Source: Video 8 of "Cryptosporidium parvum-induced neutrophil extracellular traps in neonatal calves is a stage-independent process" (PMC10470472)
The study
The authors isolate neutrophils (PMN) from the blood of healthy calves aged 2 to 6 weeks, expose them to the parasite Cryptosporidium parvum, and study how the cells respond, including whether they release neutrophil extracellular traps (extruded chromatin).

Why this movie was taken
It belongs to the live-imaging set (Videos 5–9) of neutrophils with C. parvum oocysts. Cells settled for 30 min in a plastic dish at 37°C and 5% CO2 before oocysts were added. Single panel, 3D holotomographic microscopy shown as a maximum-intensity projection: grey appears to be refractive index (label-free cell structure) and red DRAQ5, a DNA stain. The file has no individual caption, so it is not certain that this one is an oocyst-exposed sample rather than a control. Images were taken every 15 s over 120 min; the printed clock runs 00:00 to 02:00, read as hours:minutes. No scale bar.

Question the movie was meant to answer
Do the neutrophils' shape, movement, cytoplasmic contents or nuclear DNA change over the two hours, and if so how and when?

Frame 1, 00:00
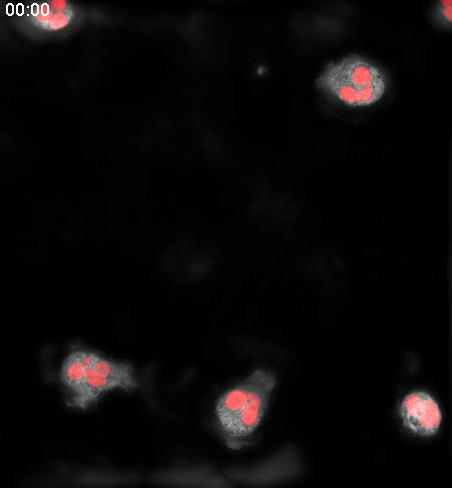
These are calf neutrophils, short-lived blood phagocytes that crawl by pushing out actin-driven lamellipodia and carry antimicrobial granules in their cytoplasm. Their chromatin is packed into several lobes joined by thin strands, a flexible nucleus suited to squeezing through tissue. When they meet a pathogen they can engulf it, degranulate or, as known from other work, decondense their chromatin and expel it as extracellular traps. The experiment asks whether *C. parvum* triggers any of this. DRAQ5 enters living cells, so nuclear staining alone does not mean death; swelling, lobe fusion or DNA spreading beyond the cell would be the warning signs.

At the start, most of the cells look intact and adherent. Three fully visible neutrophils have compact, separate lobes with sharp edges and grainy, probably granule-rich cytoplasm. Two of them extend thin, granule-poor sheets from the cell body, consistent with polarisation, though one frame cannot show crawling. The fourth, at the lower right, is rounder and denser, with broad, less clearly separated DNA masses; it may be poorly spread, or already stressed, or its lobes may simply overlap in projection. No extracellular DNA is visible, and I cannot identify an oocyst with confidence; the small refractile speck near the upper cell could be debris.

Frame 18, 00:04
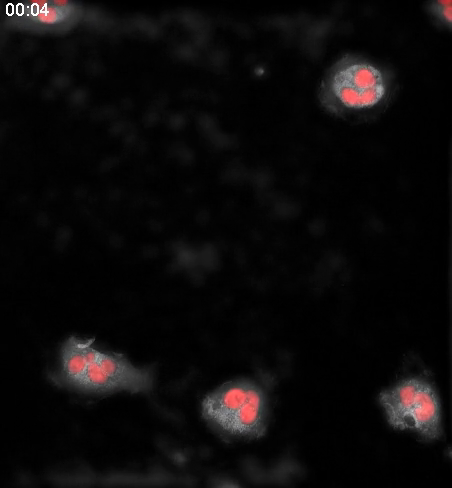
The neutrophils are remodelling their actin edges within minutes while their nuclei stay almost in place, so they are spreading and probing more than migrating. The lower-right cell changes most: within about one minute it goes from a compact, dense ball to a flattened cell with an irregular, ruffled margin, and its DNA resolves into distinct lobes. That corrects my earlier worry about stress: it was mostly poorly spread, with its lobes overlapping in projection.

Flattening also exposes dark, low-refractive-index vacuoles beside its nucleus, one still prominent at 00:04. They are probably fluid-filled, perhaps macropinosomes; I see no particle being engulfed.

The upper cell withdraws its pointed side and spreads a thin, granule-poor skirt around a rounder granular body. The lower-middle cell retracts its upper protrusion and pushes out on the opposite side, while the left cell lengthens its tapered extension and raises a bright fold, probably a membrane ruffle. Lobes remain compact, with no extracellular DNA.

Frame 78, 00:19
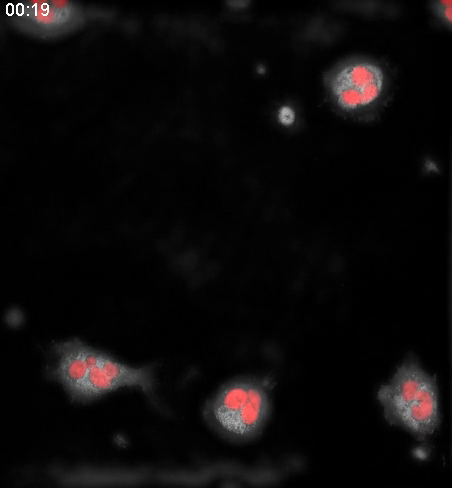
Small particles, possibly *C. parvum* oocysts, now come near the neutrophils, but no cell visibly catches one. A rounded body settles into view by 00:09 and comes within about 4 µm of the upper cell by 00:16, then ends slightly farther away, still separate. It has a structured interior and no DRAQ5 signal, and it is only about 3 µm across. An oocyst's wall excludes many dyes, but *C. parvum* oocysts are reported as 4.5 by 5.5 µm (PMC4777494), so this body looks small for one and a platelet or debris remains possible. Oocysts are not motile, so fluid probably carries it. Another particle lies near the lower-right cell, without clear contact or uptake.

The neutrophils stay anchored and keep reshaping. The lower-middle cell becomes rounder, its granules gathered beside the nucleus within a thin, even skirt. The left cell loses its bright fold and narrows its extension, which may be a trailing tail, but it barely moves. The lower-right cell's vacuole disappears early, fitting a transient fluid compartment. The nuclei of the left, upper and lower-middle cells broaden by roughly a tenth, probably by flattening as the cells settle; their lobes stay distinct, with no sign of chromatin release.

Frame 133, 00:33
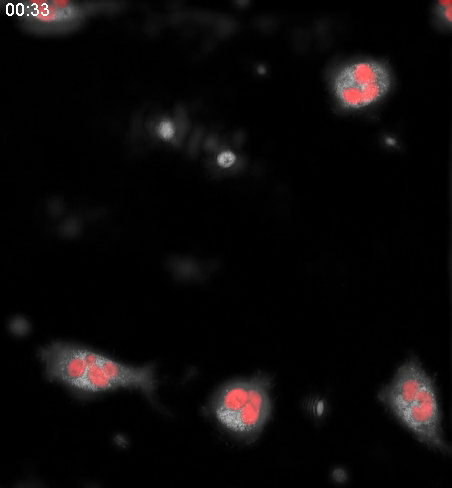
The neutrophils are polarising in place without capturing particles. The left cell advances a broad, granule-poor front while its narrow tail stays anchored and its nucleus shifts only slightly, so it is stretching rather than crawling. Actin pushing the front while the tail fails to detach would explain this. The lower-right cell withdraws a side bulge and draws out a pointed extension from its lower end, becoming spindle-shaped. The upper cell's skirt shrinks as its granular cytoplasm spreads outward on one side.

The possible oocyst lingers 4 to 6 µm from the upper cell until about 00:28, then drifts away. A similar, DRAQ5-negative body appears by 00:28, well away from the cells. Smaller particles briefly come close to the upper and lower-right cells but are not held; one is slender, perhaps a disc seen edge-on. Any contact is therefore too weak or too brief to start visible engulfment.

Nuclear outlines broaden by a further few per cent, fitting continued flattening; lobes stay separate and sharp-edged, with no extracellular DNA.

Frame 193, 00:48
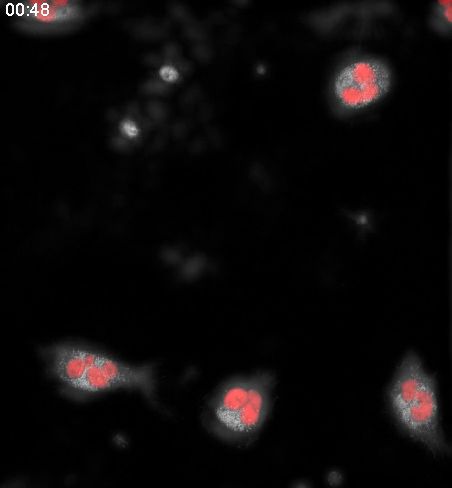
The neutrophils are settling down: their bodies and nuclei hold position for 15 minutes while only the thin actin-rich margins are still remodelling. The left cell spreads a low sheet beneath its body while its tail stays put, and the lower-right cell loses the last of its side bulge as its upper end sharpens. The lower-middle cell keeps its skirt and the upper cell scarcely changes. Firm adhesion without a directional cue could explain this, but fading activity or imaging stress cannot be excluded.

The two possible oocysts drift together, turn as they move, come close to touching, then part by 00:48. They neither stick to each other nor approach a neutrophil, which fits passive drift. Their structured interior would suit oocysts, but at about 3 µm they are small, so platelets remain possible. Smaller particles pass close to the upper and lower-middle cells but are not retained.

Granules show no obvious loss, and the nuclear lobes remain distinct, with no DNA outside the cells. Having barely met the bodies, these cells say little about what sustained contact would do.

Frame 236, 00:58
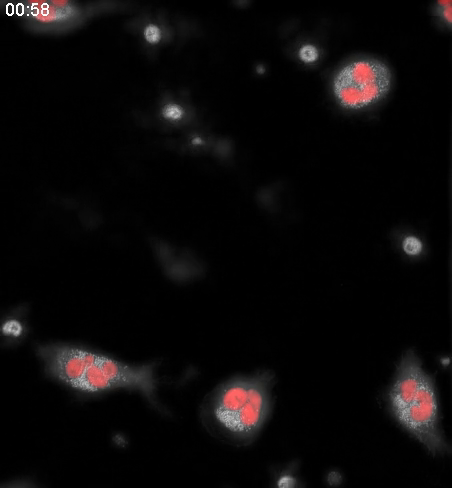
More possible oocysts are reaching the neutrophils' level, but encounter still stops short of capture. At least four new bodies appear, one closing to about its own width from the upper cell and another passing near the left cell's front; no neutrophil visibly reaches toward them. They share a size, a rounded outline, a structured interior and a lack of DRAQ5 signal, so they are probably one kind of particle. At about 3 µm across, a little over a quarter of a neutrophil's width, they are smaller than the 4.5 by 5.5 µm reported for *C. parvum* oocysts (PMC4777494), which leaves their identity open. The earlier pair nears contact again around 00:55, then separates, as expected for passively drifting particles. A smaller particle passes the lower-right cell's tip without being held.

The neutrophils remain anchored. Granular cytoplasm nearly fills the upper cell, and the left cell withdraws the low sheet beneath its body, probably through local actin disassembly. The lower-middle cell keeps a thin skirt. Nuclear lobes stay separate, and granules remain abundant: proximity alone has triggered no visible degranulation or DNA release.

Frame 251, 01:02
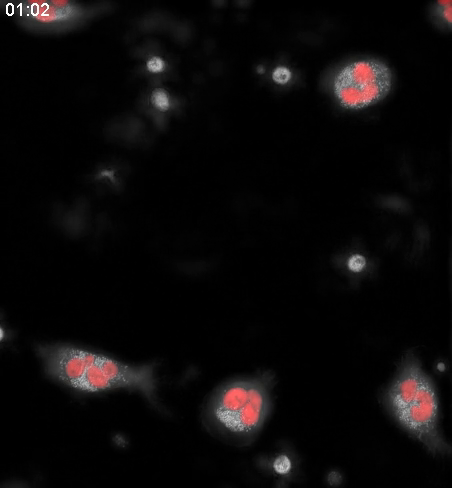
The closest encounter so far again ends without capture: a possible oocyst rises toward the lower-middle neutrophil and at about 01:00 comes within roughly 1 µm of the thin skirt, then moves back within a minute. The cell pushes out no cup or protrusion, so adhesion receptors probably never engage. The body that had neared the upper cell drifts away and lingers beside a small, stationary particle, while the two farther from the cells draw together without touching. These reversals and differing directions fit passive drift better than attraction to the cells.

The upper neutrophil keeps only a faint granule-poor rim, which flickers from image to image without any lasting growth, so it shows no clear actin response on the side where the body had been.

Otherwise the cells stay anchored, with granules and separate lobes unchanged. An irregular drifting fragment carries no DRAQ5 signal, so it gives no evidence of released chromatin.

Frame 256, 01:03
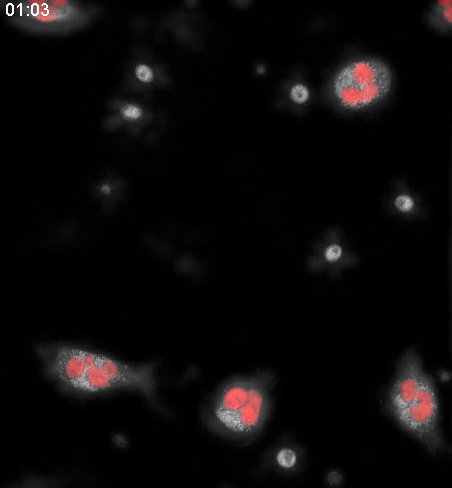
The upper neutrophil is again within reach of a possible oocyst but does not respond. The body leaves the small stationary particle without carrying it along, so nothing strong joined them, and then drifts to about its own width from the cell. The cell's faint, granule-poor rim on that side shows no steady growth or withdrawal as the body nears, so I see no sign that its actin machinery has registered the approach.

Another possible oocyst comes into view to the right of centre within about 30 seconds, probably settling from the fluid above. The other bodies wobble or move in differing directions and the upper-left pair separates slightly, as expected for passive drift. Some briefly look flattened. Tumbling or movement during imaging could explain this, but a flatter cell such as a platelet remains possible. The hazy arms around them are probably motion artefacts, not filaments.

The neutrophils stay anchored, and granules and separate lobes are unchanged.

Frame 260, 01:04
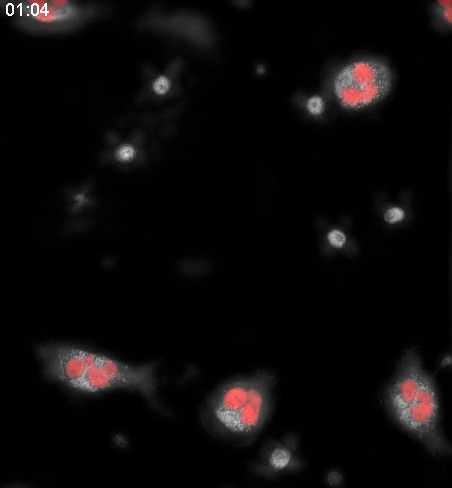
The upper neutrophil now has its closest encounter so far, and still shows no response. Over about a minute, a possible oocyst drifts in from about its own width until it nearly meets the cell's thin margin, about 1 µm away. Projection flattens depth, so it may be passing above the margin rather than touching it. The cell forms no cup and sends no granules toward the body. Engulfment needs receptors to bind and trigger actin assembly, and this approach is too recent to show whether they will.

The other bodies move independently: the upper-left pair separates to nearly twice its earlier spacing, while the pair right of centre draws closer. This again suggests passive drift, with no common pull toward the neutrophils. One upper-left body looks flattened, then round again within about 15 seconds, so tumbling or movement during imaging is likelier than a lasting shape change; a disc-shaped platelet remains possible.

The neutrophils otherwise hold their shape, with nuclear lobes compact and no extracellular DNA.

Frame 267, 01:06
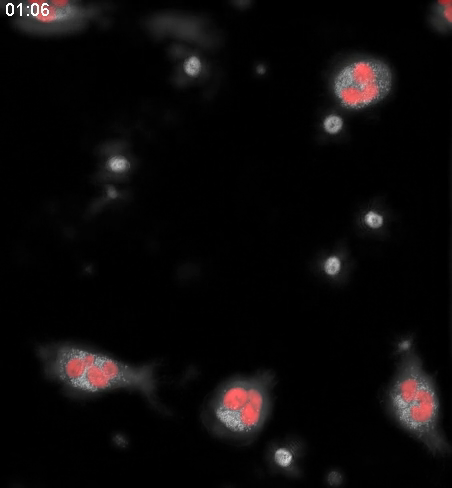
The upper neutrophil still does not capture the possible oocyst, even though the body has now stayed within about 2 µm of it for about two minutes. The body moves around the margin from the cell's flank to its underside, appears to touch the thin edge just before 01:06, then edges back. Firm receptor binding would be expected to hold it in one place; this movement instead suggests drift past the cell, though weak, rolling contact or passage above the margin cannot be excluded. No phagocytic cup forms, and the cell's outline, granules and compact nuclear lobes do not visibly change.

A smaller particle reaches the lower-right cell's pointed tip, moves off, then returns within about 30 seconds, so any attachment there is also brief at most. The body below the lower-middle cell dips away and comes back, while the upper-left pair separates further. These independent movements again favour passive drift.

Chromatin remains inside every fully visible neutrophil, so this longer proximity has triggered neither visible engulfment nor trap release.

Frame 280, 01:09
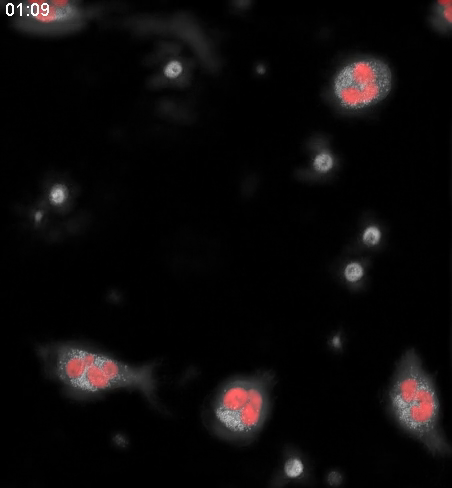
The upper neutrophil loses the possible oocyst without having bound it. The body first slides along the cell's lower margin, still close, then moves off from about 01:07 and ends more than two of its own widths away. With no tether drawn out and no membrane reaching after it, the earlier proximity was probably passage beside or above the cell rather than receptor-held contact. The particle at the lower-right cell's tip also leaves, within about a minute, and drifts more than a neutrophil's width away, so it was not firmly attached.

The other bodies keep independent paths: the right-hand pair closes up but stays separate, while one on the left travels well away from its starting place. Several show a rounded face with a dimmer centre. Oocyst contents could explain this, and a biconcave erythrocyte would look similar, but at about 3 µm these bodies are smaller than either; cattle erythrocytes are about 5 µm (PMC3933559). Platelets therefore also deserve consideration.

All the fully visible neutrophils stay anchored, with granules and compact lobes unchanged and no DRAQ5 signal outside them.

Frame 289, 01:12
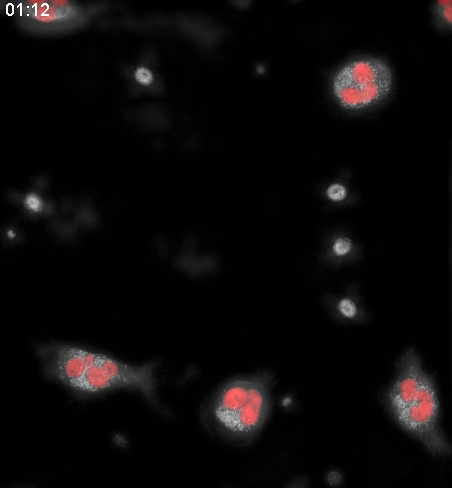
The neutrophils remain quiescent and anchored while the suspended bodies drift around them, now mostly away from the upper cell. The possible oocyst that cell failed to bind keeps receding and joins the other two in a loose, roughly even row. The row forms as the former pair separates, so it needs no adhesion between bodies; fluid drift is enough to explain it.

The small particle that earlier left the lower-right cell's tip is probably the one that now crosses to the lower-middle neutrophil and stops just short of its skirt. The cell pushes out no membrane toward it, and the larger body below that cell drifts out of view.

The middle body of the row narrows for about 15 seconds around 01:11, then rounds up. A tumbling disc could do this, which keeps a platelet or a small erythrocyte possible, although movement during imaging could mimic it.

Granules and separate nuclear lobes are unchanged, with no extracellular DNA. Over an hour of sparse, transient encounters has therefore produced no visible trap release in the fully visible cells.

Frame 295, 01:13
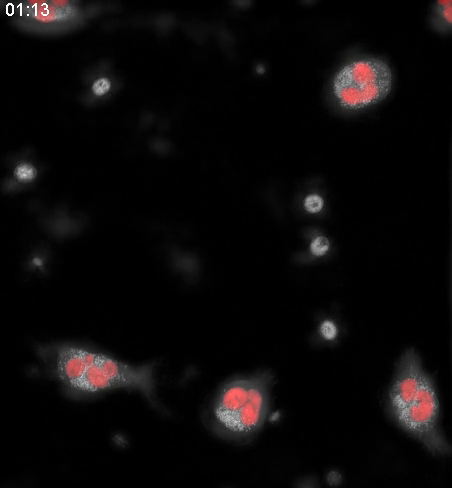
The lower-middle neutrophil now meets the small particle that had stopped short of its skirt. The particle hovers beside the cell for most of the interval, then closes in during the last 15 seconds until it seems to touch the skirt's edge. No membrane reaches for it and the granules stay gathered beside the nucleus, so drift probably brought it in. In projection it could also lie above the margin, and contact this recent cannot yet show whether receptors bind.

The middle body of the right-hand row repeatedly shows a dark, rounded notch on one side that its neighbours lack. In an oocyst this could be a gap between internal contents; nothing emerges, so it is not evidence of excystation. A dent or vacuole in a small blood cell would look similar. The row's spacing fluctuates, and bodies on the left move in different directions, again favouring passive motion.

All fully visible neutrophils remain anchored, with separate, compact lobes and no extracellular DNA.

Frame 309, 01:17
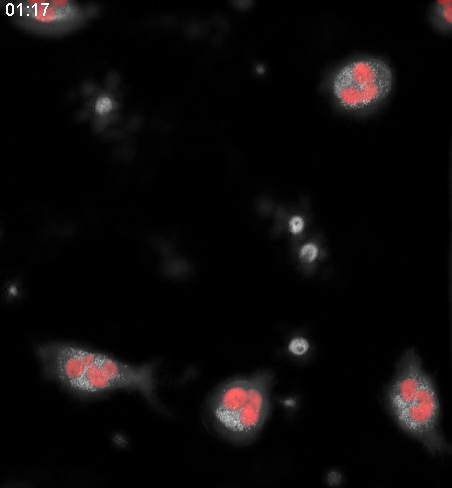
The lower-middle neutrophil does not hold the small particle it had just met, so that contact was weak at most. The particle shifts along the skirt toward the cell's upper flank during the first minute, moves off by about 01:15, briefly returns, then ends clear of the margin. No cup forms and no membrane is drawn out after it. Receptor binding strong enough to start engulfment would probably have pinned it in place.

The two upper bodies of the row nearly touch by 01:15, then stay close and drift together for about two minutes. Shared flow or weak adhesion could do this. The lower one's notch changes position as the body turns, suggesting a fixed internal gap or surface dent. The third body drifts to about its own width from the lower-middle cell but remains separate. Several bodies still show a dim centre, so other small particles, such as platelets or small erythrocytes, remain alternatives to oocysts.

All fully visible neutrophils stay anchored, with granules retained, lobes compact and no extracellular DNA.

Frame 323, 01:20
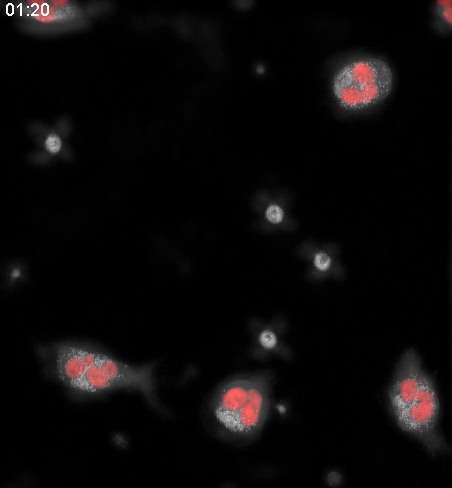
The neutrophils stay unresponsive while the drifting bodies regroup around them, and the lower-middle cell meets and loses the small particle again. The particle vanishes around 01:18, probably rising out of the imaged depth, then reappears at the skirt's edge. It backs off and ends close by but separate. Repeated returns without a cup or tether suggest it lingers near the cell without being firmly bound.

The two bodies that had drifted together start to part by about 01:18, briefly draw nearer, then end roughly twice as far apart. Shared flow therefore explains their pairing better than lasting adhesion. The third body slides across above the lower-middle cell, mostly after 01:19, but no membrane extends toward it. It keeps a round outline as it moves, so it is nearer a sphere than a tumbling disc, which modestly favours an oocyst although its 3 µm size does not.

The fully visible neutrophils keep their granules and separate lobes, with no extracellular DNA. The lower-right cell's nucleus has broadened a little, which could be flattening, and its lower side now swells slightly with smooth cytoplasm.

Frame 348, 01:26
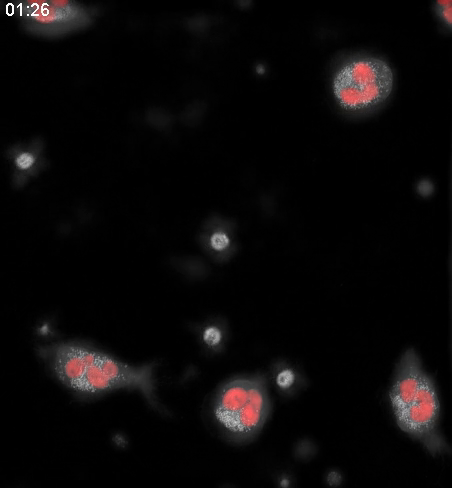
The neutrophils now begin to change in outline, apparently without any binding event. The upper, lower-middle and lower-right cells each carry a smooth, curved, granule-poor bulge on one side, clearer now than at 01:20, while the left cell's granules begin to thin. Fluid uptake, or local loosening of the actin cortex so that clear cytoplasm bulges out, could explain this; activation or imaging stress could lie behind either.

Encounters centre on the lower-middle cell. One possible oocyst lingers above it until about 01:24, then slides around its flank and ends about 1 µm from the skirt, while a second closes in from above. The cell forms no cup toward either; the flanking body's arrival is too recent to rule out binding. The small particle that kept returning leaves by 01:21, further evidence against firm attachment.

Those two bodies almost touch around 01:25, then part within two minutes, so any adhesion is weak. The upper one's deep notch shrinks as it turns, fitting an internal gap or dent; nothing emerges.

Lobes remain separate, with no extracellular DNA.

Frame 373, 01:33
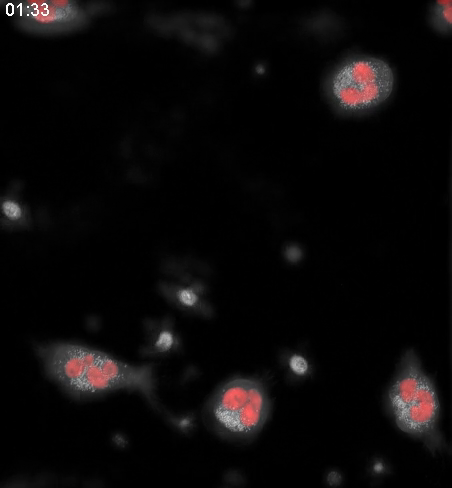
The lower-middle neutrophil gets a longer test than before and still does not hold its neighbour. The possible oocyst beside it first drifts off a little, slides further around the flank, stays within 1 µm of the skirt for about a minute around 01:29, then retreats from 01:30 and is clear by 01:33. No cup or membrane follows it, so the contact left open in the last note did not lead to firm binding.

The other two bodies approach each other and travel as a close pair from about 01:30 to 01:32, then begin to part without touching. The lower one's dark gap grows and shifts as it turns, again fitting rotation of an internal space or surface dent, with nothing emerging.

The left cell loses the particle at its front by about 01:28. Another drifts up to the tip of its thin tail in the last minute, too recently to show capture. Its granules keep thinning as its front fills with smoother, granule-poor cytoplasm, so it is changing without a captured target. The smooth bulges on the other cells persist. Lobes stay separate and no extracellular DNA appears.

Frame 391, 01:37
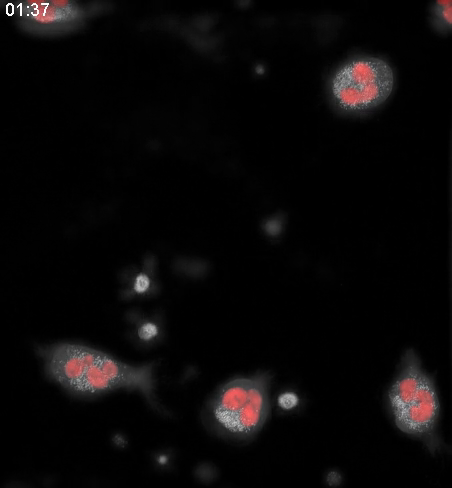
The left neutrophil continues to change while brief encounters come and go. Its granules become sparser and a smooth, rounded, granule-poor area fills its front. Degranulation, spreading out of the granules or slight swelling could each do this; the frames do not report which.

It also has a close visitor: the lower of the two bodies above it comes within about 1 µm of its margin near 01:34, then retreats within two minutes. The particle at its tail tip leaves almost at once, returns near it around 01:35, then leaves again. Neither is firmly held. The two bodies separate, then draw together without touching, their internal gaps shifting as they turn.

The possible oocyst to the upper right of the lower-middle cell hovers until about 01:35, then slides down the flank and ends within its own width of the skirt. Fine, granule-poor spikes on that flank were already present before this approach and do not follow the body, so they look like standing membrane protrusions rather than a response. No cup forms.

The other cells keep their granules, lobes stay separate and no extracellular DNA appears.

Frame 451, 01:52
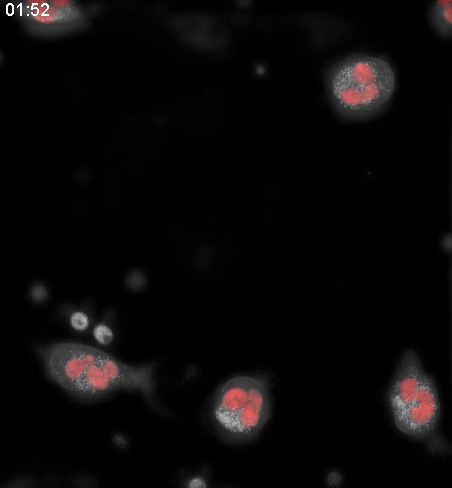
The left and upper neutrophils are becoming smoother and broader, while encounters still end without capture. The left cell's granules thin further around its nucleus and a smooth, rounded dome now fills its front. The upper cell widens, with clear cytoplasm bulging on one side and fewer distinct granules. Early swelling, degranulation or granule dispersal could explain this. The lower-middle and lower-right cells keep their granules but hold similar, smaller domes.

Two possible oocysts circle one another above the left cell and settle toward its upper flank after about 01:45. The notched one comes within about 0.5 µm of the margin near 01:49, then slides about 5 µm along it toward the front, so it is not firmly pinned. By 01:52 it still lies close and the other a few micrometres away, yet the cell forms no cup.

The lower-middle cell's visitor nearly touches its lower flank at about 01:40, then drifts off below; spikes at the upper flank persist. More blurred bodies appear, probably still suspended above the imaged layer.

DRAQ5 dims in all four nuclei, as bleaching would do, but lobes stay separate with no extracellular DNA.

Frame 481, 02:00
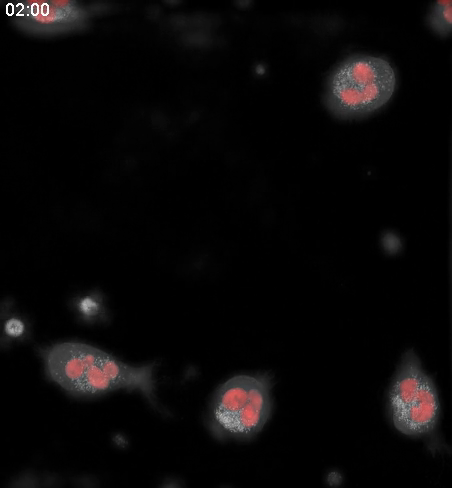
The left neutrophil ends the movie without capturing either possible oocyst beside it. One drifts past its front and away. The notched one slides toward the tail base, almost meets the margin at about 01:55, then lifts off within a minute or two and is clear by 02:00. No cup or tether follows, so there was no firm binding. A companion three-dimensional view whose layout matches the end of this recording places both bodies at about the height of the cells, so the lack of capture is not simply passage far above. The notch changes direction repeatedly, again fitting rotation of an internal gap or dent; nothing emerges.

The left and upper cells end smoother, broader and with sparser granules than at 01:52, while the lower-middle cell keeps its cluster.

Over two hours, the neutrophils spread and polarised early, then stayed anchored, and late on grew smooth, granule-poor bulges. Lobes stayed separate, with no visible uptake or extracellular DNA. This argues against trap release in these few cells, but not against slower activation or a response to sustained contact, and the bodies may not all be oocysts.

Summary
Neutrophils use actin to spread and crawl, carry antimicrobial granules, and pack their chromatin into flexible lobes that they can expel as traps. Here the fully visible cells remodelled early: the dense lower-right cell flattened within about a minute, and by 00:33 it and the left cell were elongated. Their nuclei barely moved, so this was spreading and polarising in place, not migration. From about 00:48 they stayed anchored, with only local changes at the edges. DRAQ5-negative bodies, possibly oocysts, drifted in from 00:09 and became more numerous near 00:58. Several came within 1 µm of a neutrophil in projection, but none was visibly engulfed or firmly held.

From about 01:20 the cells changed again. Smooth, curved, granule-poor bulges grew on all four, and refractive granules became sparser in the left cell and, later, the upper cell, which also broadened by about 15%. Degranulation, granule dispersal or early swelling could explain this. Nuclear lobes remain separate, with no extracellular DNA.

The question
The movie answers partly. Shape changes: 00:00 to 00:58 shows spreading and elongation, and 01:20 to 02:00 shows smooth bulges and, in the left and upper cells, broadening. Movement is minimal: after the first half hour the nuclei shift by less than 1 µm. Cytoplasmic contents change late: granules thin in the left and upper cells but not clearly in the lower-middle or lower-right cells. Nuclear outlines broaden by about a fifth to a quarter between 00:04 and 01:20, which may be flattening or slight chromatin loosening, but the lobes stay separate and intracellular. DRAQ5 signal then falls by roughly a quarter to a third in all four cells, as bleaching would do. Thus no trap release is visible by two hours. In earlier work, bovine neutrophils exposed to *C. parvum* gained cytoplasmic size and changed nuclear structure (PMC8945010); these cells partly resemble that, but without a control, confirmed oocysts or more cells the cause remains open.

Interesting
1. Late smooth bulges and granule thinning with intact lobes could mean degranulation and cortex loosening, or osmotic or imaging stress preceding nuclear change. I am fairly sure of the change and unsure of its cause. Quantify refractive index and cell volume, measure released elastase and surface CD63, add a membrane-integrity dye, and compare unexposed and unimaged cells beyond two hours.

2. The lower-middle cell keeps granules clustered beside its nucleus, leaving a granule-poor skirt (00:19 to 02:00). Microtubules may hold them there, or actin may exclude them from the margin. The arrangement is clear, but the mechanism is a guess. Label tubulin and actin, then apply nocodazole or latrunculin.

3. Bodies repeatedly approach without capture (01:00 to 02:00). At about 3 µm they are smaller than the 4.5 by 5.5 µm reported for *C. parvum* oocysts (PMC4777494), so they may be platelets or other small particles as well as oocysts. If oocysts, missing opsonins or a poorly recognised wall could explain the indifference. Lack of visible capture is fairly certain; identity is not. Label oocyst walls, compare serum-opsonised with untreated oocysts, and track contacts in three dimensions.

